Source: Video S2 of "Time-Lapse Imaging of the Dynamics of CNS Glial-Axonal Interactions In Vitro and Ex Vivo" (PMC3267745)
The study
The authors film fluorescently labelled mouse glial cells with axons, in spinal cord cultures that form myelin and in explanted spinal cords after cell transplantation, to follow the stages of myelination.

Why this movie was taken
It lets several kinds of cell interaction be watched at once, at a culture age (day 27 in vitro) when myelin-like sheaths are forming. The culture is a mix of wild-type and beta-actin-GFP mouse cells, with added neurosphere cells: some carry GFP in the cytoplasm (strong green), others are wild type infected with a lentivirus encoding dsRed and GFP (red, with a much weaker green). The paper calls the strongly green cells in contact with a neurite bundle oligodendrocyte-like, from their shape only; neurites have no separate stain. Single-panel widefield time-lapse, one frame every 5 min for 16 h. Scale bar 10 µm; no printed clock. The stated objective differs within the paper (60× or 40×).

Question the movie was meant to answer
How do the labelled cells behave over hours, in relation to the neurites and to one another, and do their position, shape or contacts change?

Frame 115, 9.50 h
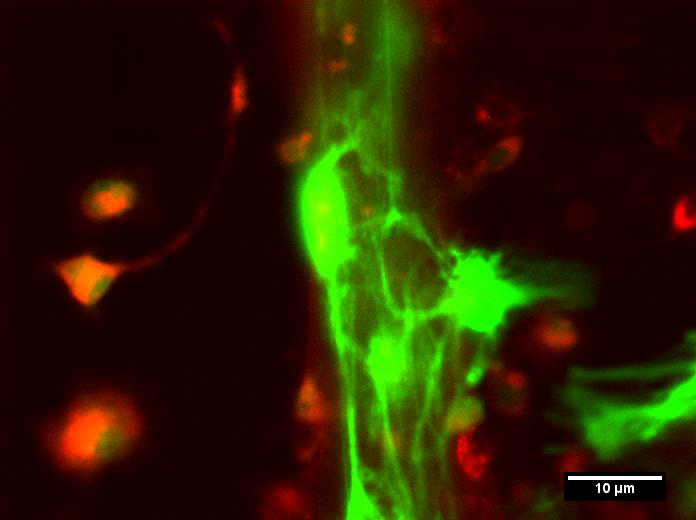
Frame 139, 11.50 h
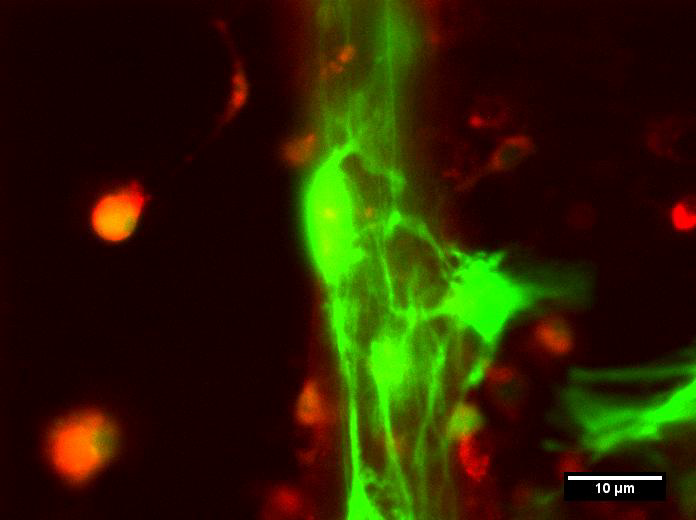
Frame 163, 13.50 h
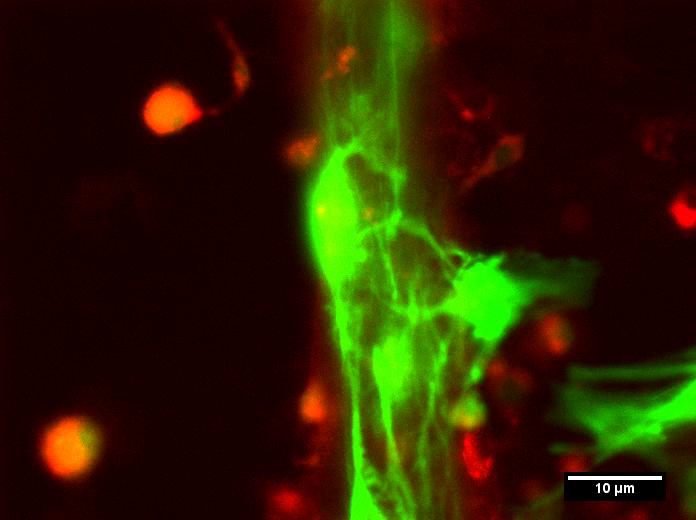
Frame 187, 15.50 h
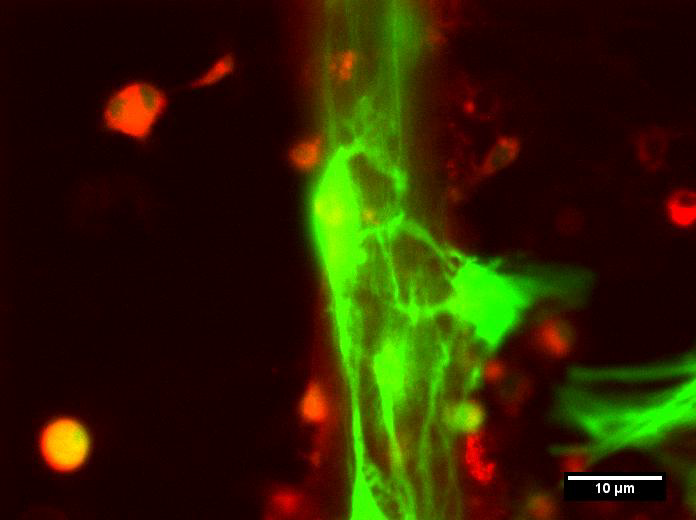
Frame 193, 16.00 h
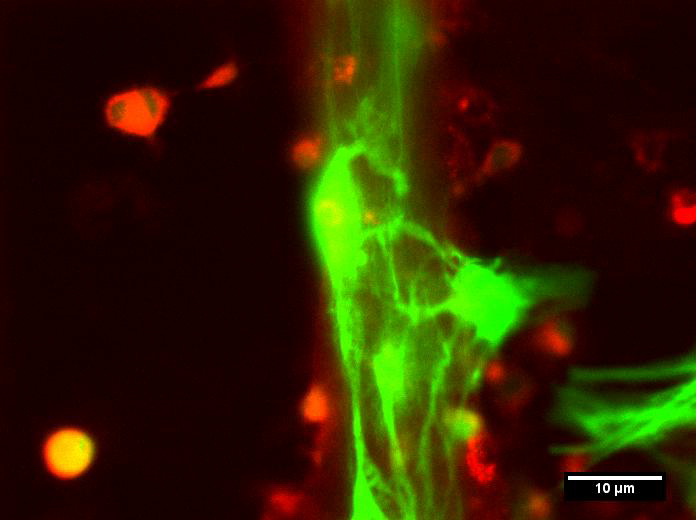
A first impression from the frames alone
The cell body is pulled back along its own anchored process without a broad lamella. Seen: after reaching the remains, the rounded body returns about 13 µm toward the far swelling, which holds while the thread shortens. Known: anchored processes can store or generate tension. Inference: the trail acts as a tether and return route, with contraction or recoil moving the body. It accelerates late, which argues against simple passive recoil.

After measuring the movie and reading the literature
After engulfing, a cell returns towards its tail
In one cell of one film, a microglia-like cell that had engulfed a dying neighbour rounded up and moved back towards a swelling that stayed in place on its own thin tail, in steps and with no broad front visible; what drove it was not tested.

The cause could not be tested: the film has no cut tail, inhibitor, adhesion or force readout. What follows is one cell and one return.

A red, microglia-like cell crawls in with a broad ruffling front and a long tail, settles beside a smaller cell and engulfs it at about 10.4 h. The first reader saw it go back along its tail as if tethered.

The movement is real. The body moves 12.7 µm by the printed bar in frames 139-163, and 16.7 µm from frame 134. The bar is uncertain, since the paper gives two objectives and its own figure panels carry bars of different length. Drift is at most 0.2 px and the swelling holds, apart from a brief stretch. The tail shortens from 218 to 86 px. The green fringe ahead of the cell is large in 5 of 5 outward frames and nearly absent in 9 of 9 return frames. A faint red fringe remains, but it is no stronger at the front than around the cell and weaker than that of a rounded neighbour, so halo explains it. A very thin front could still be missed.

Late acceleration is not supported: movement goes in steps, with a near stop at frames 140-144. That disfavours passive recoil but does not identify a motor.

Evidence on pulling is split. For: the thread straightens as return begins, the body later has a cusp along it, and in 5 of 7 windows the body heads within 23 degrees of the swelling. Against: the near stop comes on a straight thread; in 2 of 7 windows the body moves about 40 degrees off that line while the thread bends; and in 5 of 7 it is more than 20 degrees off the local thread, though the thread is faint there. Beads converge on the thread but also move along it, so they do not report strain.

The return does not last: the far tail is withdrawn after about frame 165 and the body moves off again. Another red cell rounds over the same hours, so stress may contribute.

Fig. 4C-E pictures the start, engulfment and end, and the text reports the engulfment, without discussing the return in the passages I read. No comparable cell appeared in four other movies. Soma movement along processes in microglia and reversal towards the old tail in Schwann cells are known. What remains new is the setting after engulfment, in a single cell.

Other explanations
1. Active contraction of the anchored tail pulls the soma (first reader), about 33%. For: thread shortens 218 to 86 px, straightens at onset; soma cusp within about 20 degrees of the thread in frames 156-168; motion within 23 degrees of the swelling in 5 of 7 windows; two beads converge from about 39 to 12 px apart in frames 145-154. Against: near stop while straight; about 40 degrees off the swelling line in 2 of 7 windows, when the body was among its fastest and the thread bent; the beads are mobile (material ran from the swelling at 138-145), so they do not report strain.
2. Passive elastic recoil, about 5%. Against: steps over about 2.4 h, no steady slowing.
3. Rounding or adhesion loss from phototoxicity or stress as main cause, about 9%. For: the lower-left red cell also rounds (area 4536 to 2414 px, frames 74-188). Against: that one cell shows no return along a process; the phagocyte later changes shape and puts out small protrusions.
4. Drift or focus artefact, about 1%: drift <=0.2 px.
5. Identity swap with the engulfed cell, about 2%: the thread stays with the lower body through engulfment.

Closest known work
Nearest for microglia: PMC12782555 (opened): reactive microglia in mouse slices extend processes and somas translocate along them; contact and envelopment are reversible. Same: soma moves along a process in stop-go fashion. Differs: prion-infected slices, newly extended process, no return along the old tail after engulfment.
Nearest for the reversal: PMC3522601 (opened): Schwann somas reverse and the old tail becomes the front; 12.5% of 16 cells in DMSO, more after frontal myosin II inhibition. Differs: cell type, no engulfment.
PMC6414652 (opened): matrix stretch and recoil; cites recoil of the cell body on glass after tail detachment. Differs: sudden and forward.
PMC9674339 (opened): zebrafish microglia carry phagosomes along a branch to the soma; here the soma moves.
PMC11790904 (opened): stepwise neuronal soma translocation from myosin II at the rear.
Left as new: only the setting, one return towards the old tail after engulfment.

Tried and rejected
My first draft said the body moved 24-76 degrees off the thread in every window. Withdrawn: that used the red mask with cargo and thread direction close to the soma; the repeat with the green mask and three rings gives 5 of 7 windows.
First lamella count could include the tail; replaced by a front-sector count, and the remaining red fringe was tested against a rounded control cell.
Late acceleration: not supported. Drift: rejected. Bead convergence as proof of contraction: rejected, beads are mobile. Least-cost thread tracing is uncertain where the thread is faint. Searches in checks were of titles and abstracts only.

